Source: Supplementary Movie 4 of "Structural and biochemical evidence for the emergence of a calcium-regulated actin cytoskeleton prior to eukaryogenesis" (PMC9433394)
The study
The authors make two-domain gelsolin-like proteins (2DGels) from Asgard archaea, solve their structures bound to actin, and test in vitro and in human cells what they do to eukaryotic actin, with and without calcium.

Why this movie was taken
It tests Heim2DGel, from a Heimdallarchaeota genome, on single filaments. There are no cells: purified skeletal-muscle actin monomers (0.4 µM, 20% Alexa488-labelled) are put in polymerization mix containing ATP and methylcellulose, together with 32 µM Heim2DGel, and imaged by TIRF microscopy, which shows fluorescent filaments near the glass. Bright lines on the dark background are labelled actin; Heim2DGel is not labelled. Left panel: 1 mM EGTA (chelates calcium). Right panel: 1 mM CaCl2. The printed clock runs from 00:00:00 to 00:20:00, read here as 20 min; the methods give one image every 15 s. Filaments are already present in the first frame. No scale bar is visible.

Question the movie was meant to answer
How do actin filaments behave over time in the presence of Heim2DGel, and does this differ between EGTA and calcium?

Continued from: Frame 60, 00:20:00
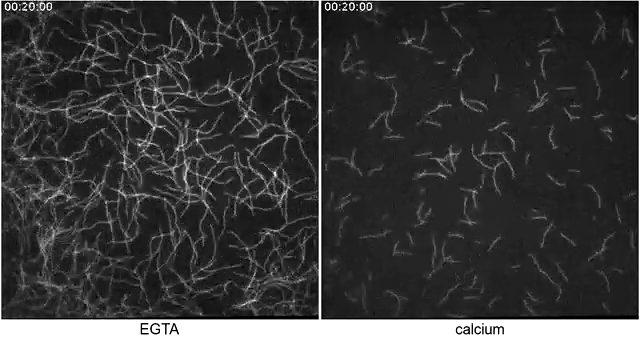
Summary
Actin monomers assemble into flexible filaments that methylcellulose keeps near the glass. At 00:00 both conditions contain separate filaments, more numerous in calcium and with more short pieces there. In EGTA, filaments lengthen and accumulate by about 04:45, and visible filament reaches roughly four times its starting amount by 20:00, rising more slowly after about 17:00. Elongation, new filaments and filaments settling near the glass could all contribute. They also gather into stars, strands and loose sheaves. Most contacts exchange within about a minute, but the central group held for several minutes before dispersing at 14:30–15:15, and a cluster in the dense lower-right area kept its core longer. No thick, stable bundle forms, so weak methylcellulose attraction plus entanglement is enough, and any Heim2DGel bridges must be brief.

In calcium, two early clusters open out and visible filament falls to about half by 06:45, mainly because filaments disappear; the survivors are only 10–25% shorter. The amount then stays level until about 14:00 and climbs by about half by 20:00, through more filaments rather than longer ones. As filaments become more numerous, a small central cluster appears and lasts from about 17:00 to the end.

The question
With Heim2DGel in EGTA, filaments accumulate into a dense, mobile mesh. With calcium, they are lost early, remain short, and recover only partly: calcium starts with at least as much filament as EGTA and ends with less than a quarter as much. An 80-fold excess of Heim2DGel without calcium therefore does not prevent assembly.

The movie only partly answers what Heim2DGel does. Calcium-activated capping, sequestration or severing would each fit, alone or combined, but no break was clearly seen. The companion movies help, although their conditions may differ. With Loki2DGel, filaments accumulate in calcium, so calcium itself need not block assembly, and thick lasting bundles form in EGTA that are absent here. With MKD1-2DGel in calcium, filaments break into more than three times as many short fragments and then vanish; Heim2DGel shows no such burst within its movie, though severing before the first frame is possible. No actin-only controls are shown, and each condition is one field.

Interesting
1. In calcium, early loss is followed by a plateau and then a partial recovery in number at constant length. Capped barbed ends with continuing nucleation or landing would explain this. Tight sequestration by an 80-fold excess should leave too little monomer for recovery, so it fits less well. I am fairly sure of the course in this field, not of its cause. Test by counting filaments in several fields, with and without Heim2DGel, and by two-colour tracking of end growth and breaks.

2. In EGTA, late filaments are far more numerous, yet the longest resolvable ones gain only about a quarter in length, mostly by about 09:15. Nucleation, fragmentation or landing may add filaments while monomer runs low. Crossings hide many ends, so I am only moderately sure. Test by tracking individual lengths and landing events, and by measuring free monomer.

3. Contact lifetime seems to follow local filament density in both conditions: clusters last longest in the dense part of EGTA, and in calcium at the start and after the late recovery. This suggests calcium limits networks by limiting filaments, not by abolishing attraction. Methylcellulose alone can bundle actin above about 0.2% in other work (PMC2443286), so Heim2DGel crosslinks need not be involved. Test with labelled Heim2DGel, methylcellulose titration, actin-only controls and low-speed sedimentation.

